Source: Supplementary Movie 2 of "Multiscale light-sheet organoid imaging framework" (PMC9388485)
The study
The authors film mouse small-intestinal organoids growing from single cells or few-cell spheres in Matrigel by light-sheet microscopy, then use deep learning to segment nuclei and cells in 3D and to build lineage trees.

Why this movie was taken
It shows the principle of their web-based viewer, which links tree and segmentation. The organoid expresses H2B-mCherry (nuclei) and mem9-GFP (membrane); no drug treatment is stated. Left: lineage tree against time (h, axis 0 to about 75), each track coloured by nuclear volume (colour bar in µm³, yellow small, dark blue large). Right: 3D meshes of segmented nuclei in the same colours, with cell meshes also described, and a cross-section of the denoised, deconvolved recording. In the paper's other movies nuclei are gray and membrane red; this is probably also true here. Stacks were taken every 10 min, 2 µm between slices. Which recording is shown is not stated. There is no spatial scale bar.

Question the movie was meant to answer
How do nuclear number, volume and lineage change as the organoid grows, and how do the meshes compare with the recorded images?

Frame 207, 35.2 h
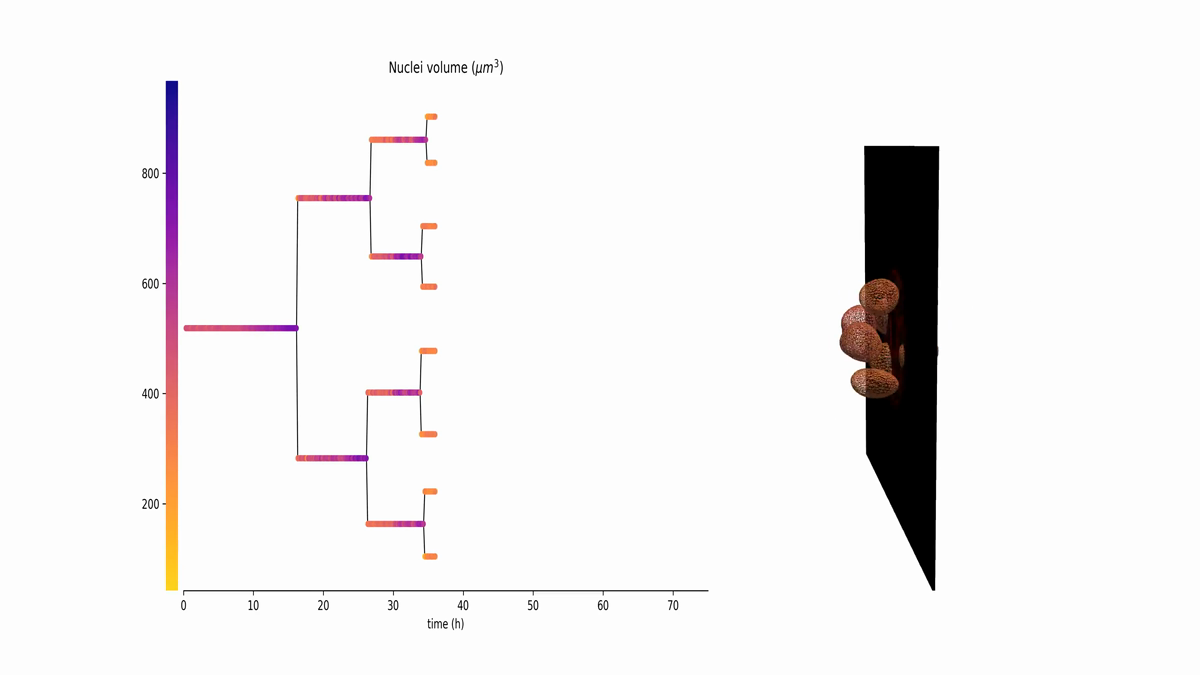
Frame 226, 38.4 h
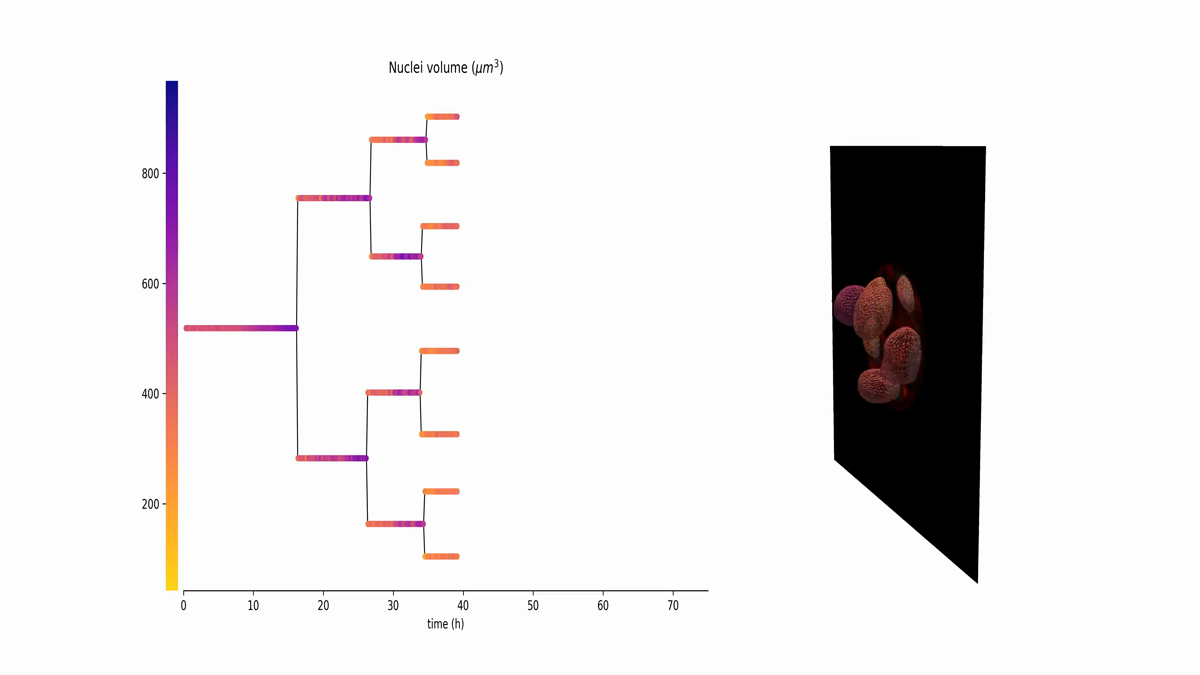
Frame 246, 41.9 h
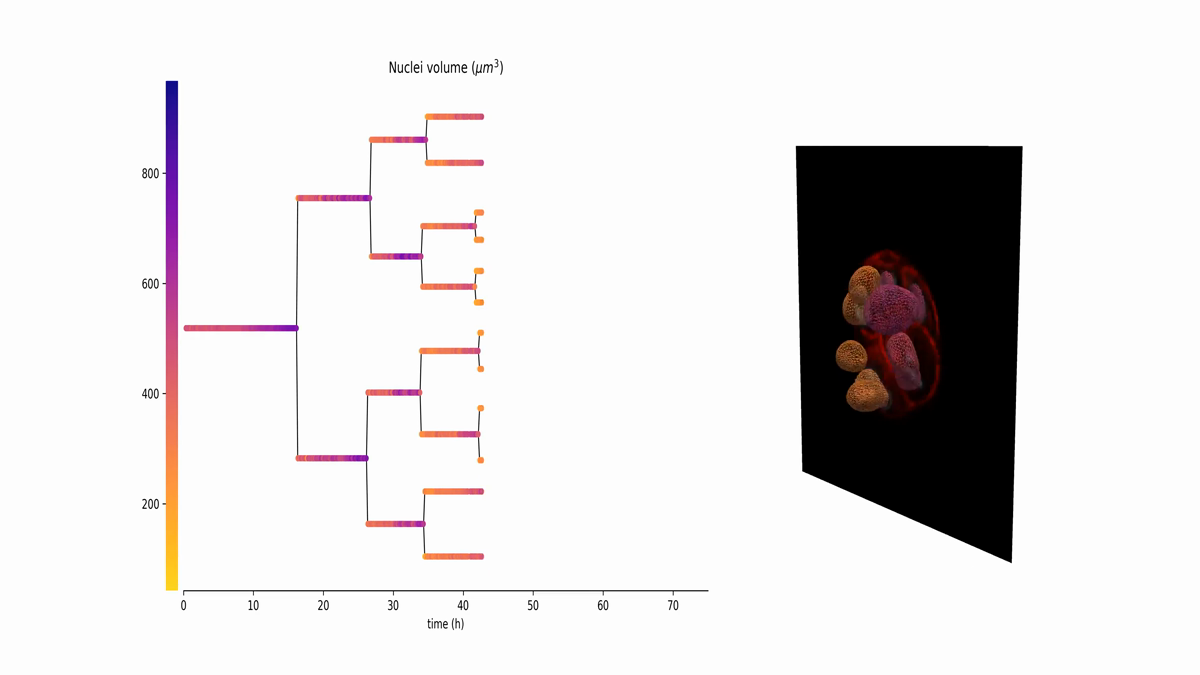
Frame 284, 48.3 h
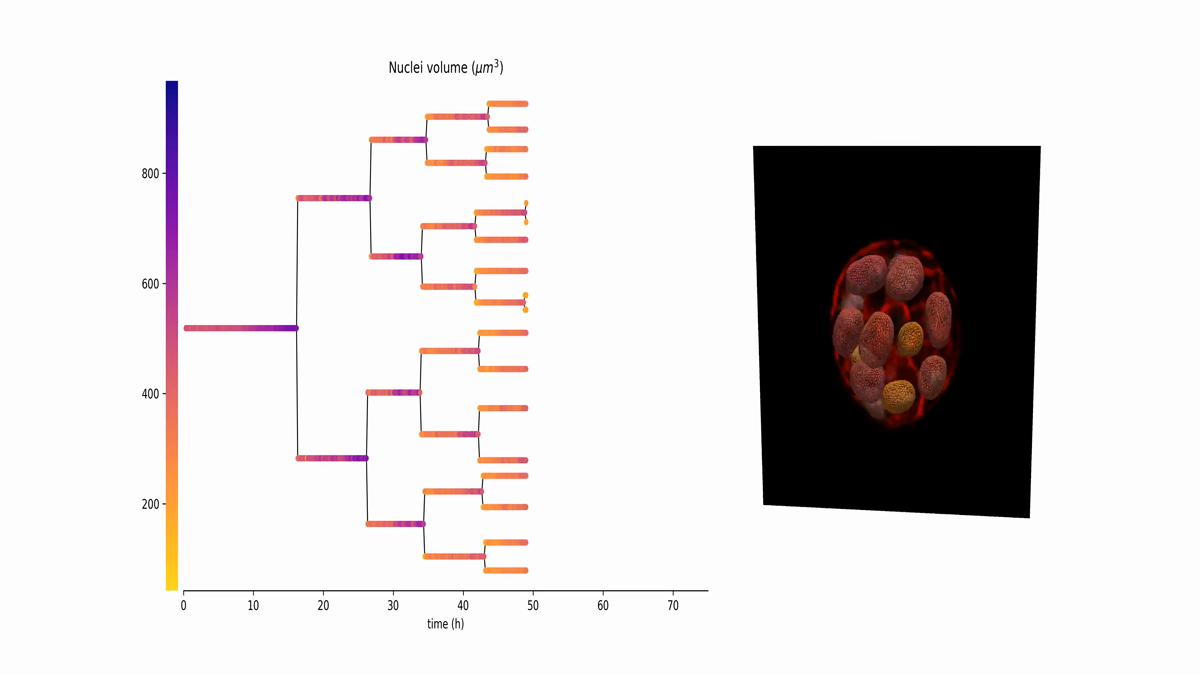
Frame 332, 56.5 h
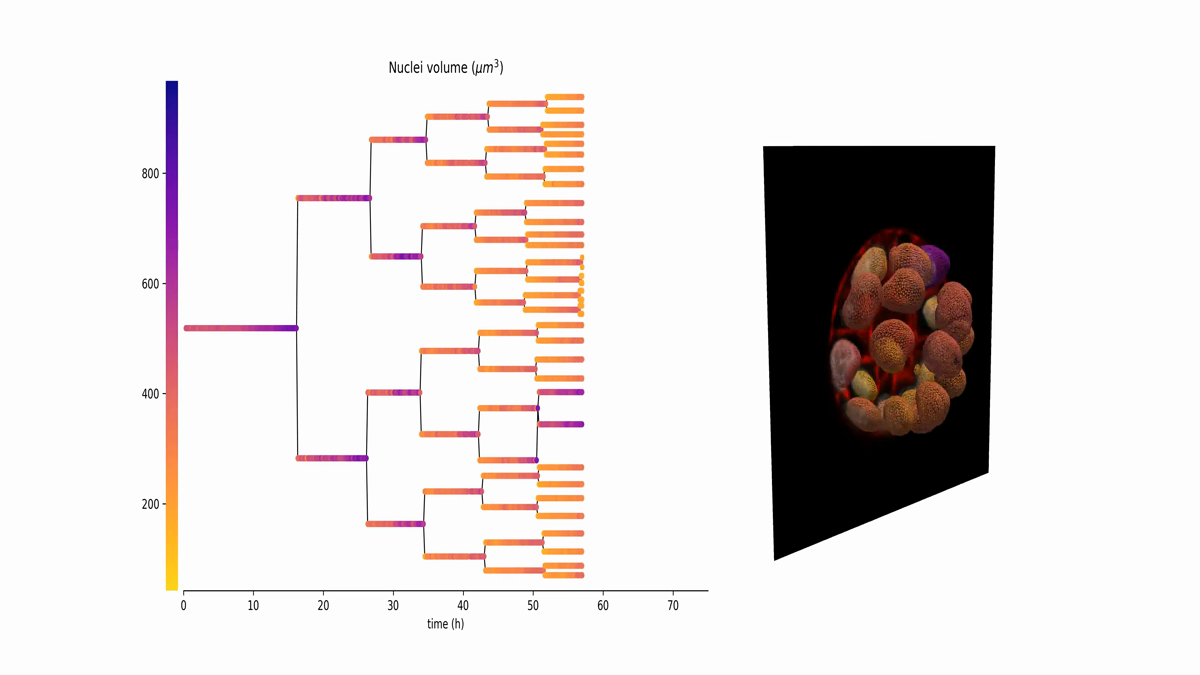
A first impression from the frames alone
Two sister nuclei merge just before mitosis and share one division, founding a probably tetraploid lineage. Seen: two sister tracks run separately for about 8 h and reach larger volumes than most relatives. Both then jump to the same value, about 730-750 µm³, and one division gives two daughters instead of four. Those daughters stay about twice as large as other nuclei. Inference: cytokinesis failed near 42 h, and the binucleate cell pooled its chromosomes on one spindle. Known from other work: bipolar division of binucleate epithelial cells gives near-tetraploid daughters. This would be spontaneous whole-genome doubling at the 12-16-cell stage with no drug treatment stated, captured with full ancestry. Cell fusion or a linking error could also start the pattern.

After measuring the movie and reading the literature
Half-divided gut cell later makes doubled daughters
In one growing mouse gut organoid, one of eight sister-cell pairs went into a single shared division instead of two, giving two daughters with nuclei about twice normal size; the paper shows what appears to be this same event in close-up and explains it by an unfinished cell division.

A cell that copies its chromosomes but fails to finish separating ends up with two nuclei. If both enter the next division together, two daughters with doubled genomes can result. The first reader proposed this from a lineage tree. What the movie cannot show should come first: DNA content was not measured, and the rendered meshes do not resolve a membrane or a shared chromosome plate. Doubling of the genome is therefore inferred from nuclear volume and from the tree.

The tree pattern is real and is seen in one of eight sister pairs. Two sister tracks begin near 42.3 h and converge near 50.4 h on one division with two daughters; the other 14 tracks give 28. Both ends read about 750 µm³. The two daughters then measure about 1.9 to 2.5 times the median of other tracks at four times, and peak near 880 µm³. Their own daughters mostly stay large.

Two measurements went against the first reading or mine. The sisters were not unusually large until one or two hours before mitosis. And the doubled daughters took about 9.5 and 10 h to divide, somewhat longer than the median of 8.7 h in 16 readable ordinary tracks, though within their range of 7.4 to 10.6 h. Twelve ordinary tracks could not be read cleanly or were excluded, so this suggests at most a mild delay.

A tracking mistake must be considered, because the edge joining merged tracks is added by hand. The source paper answers this with raw images. Fig. 5b, from recording 002, shows a region still connecting the sisters, one large round cell with one plate at 50:30, and two separating masses at 50:40. Times and tree match this movie, so I infer that it is the same cell. Fusion of separated sisters is disfavoured by that connection. Why cytokinesis failed in this cell is untested; similar cells in fixed, not continuously illuminated organoids argue against light damage as the general cause.

The paper reports merging in most of its recordings, failed late cytokinesis in all cases examined, frequent extrusion, absence from crypts, control by Lats1 and Limk1, and continued cycling without arrest. Its curves for two other recordings show the same volume pattern. The other movies carry no full trees, so I could not count events there; two show oversized nuclei of origin I did not trace. Outside this paper, the nearest opened work is bipolar division of asbestos-induced binucleate cells into near-tetraploid daughters.

Verdict: a genuine event, correctly interpreted, and already a main result of the source paper. Nothing substantial is left as new.

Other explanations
1. Linking or curation error. For: the edge joining merged tracks is added by hand because the tracker makes acyclic graphs; both end markers carry about the same value. Against: Fig. 5b raw images show one plate then two masses, and the doubled volume persists. 0.02.
2. Fusion of fully separated sisters. For: separate tracks for 8 h, ordinary volumes until late. Against: the connecting region in Fig. 5b and the statement that sisters never fully separated. 0.02.
3. Endoreplication or unusual growth of two ordinary daughters. Against: two tracks enter the division and only two leave. 0.01.
4. Phototoxicity as the cause. This concerns cause, not event. Against: fixed organoids without continuous illumination also show binucleate cells and large nuclei (Fig. 5e). Not excluded for this one cell.

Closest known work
PMC9388485 (opened): the source paper; apparently the same event, same interpretation, plus statistics, fates, perturbations and the statement that these cells do not arrest. Nothing substantial is left as new.
PMC5355243 (opened): live imaging plus FISH; cytokinetic bridges regress to binucleate cells, whose bipolar divisions produce near-tetraploidy. Same sequence; human bronchial epithelial and mesothelial cells, asbestos-induced.
PMC5438690 (opened): cytokinesis failure and more binucleate cells in spheroids than in 2D. TSA/pc, Hek293 and HeLa lines, no organoid lineage tree.
PMC6023609 (search abstract only): division in intestinal organoids by light-sheet; the abstract does not mention binucleation.

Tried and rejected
My earlier remark that the doubled cells divide on the same schedule as their neighbours, and that this was not stated in print, is withdrawn. Measured, both lie above the median of readable ordinary tracks, and the Discussion already says they do not arrest. Head sampling failed on neighbouring tracks in a check (script error), so fixed tracks were read instead. Values near 365 µm³ after a track ends or in blank background are spurious colour matches and were ignored. Late rows overlap, so track counts after about 53 h are not exact. The shared plate was sought in the movie and not resolved. Movie 1 panels at 42-50 h are maximum projections and could not be matched to this cell. Supplement figure images could not be opened.

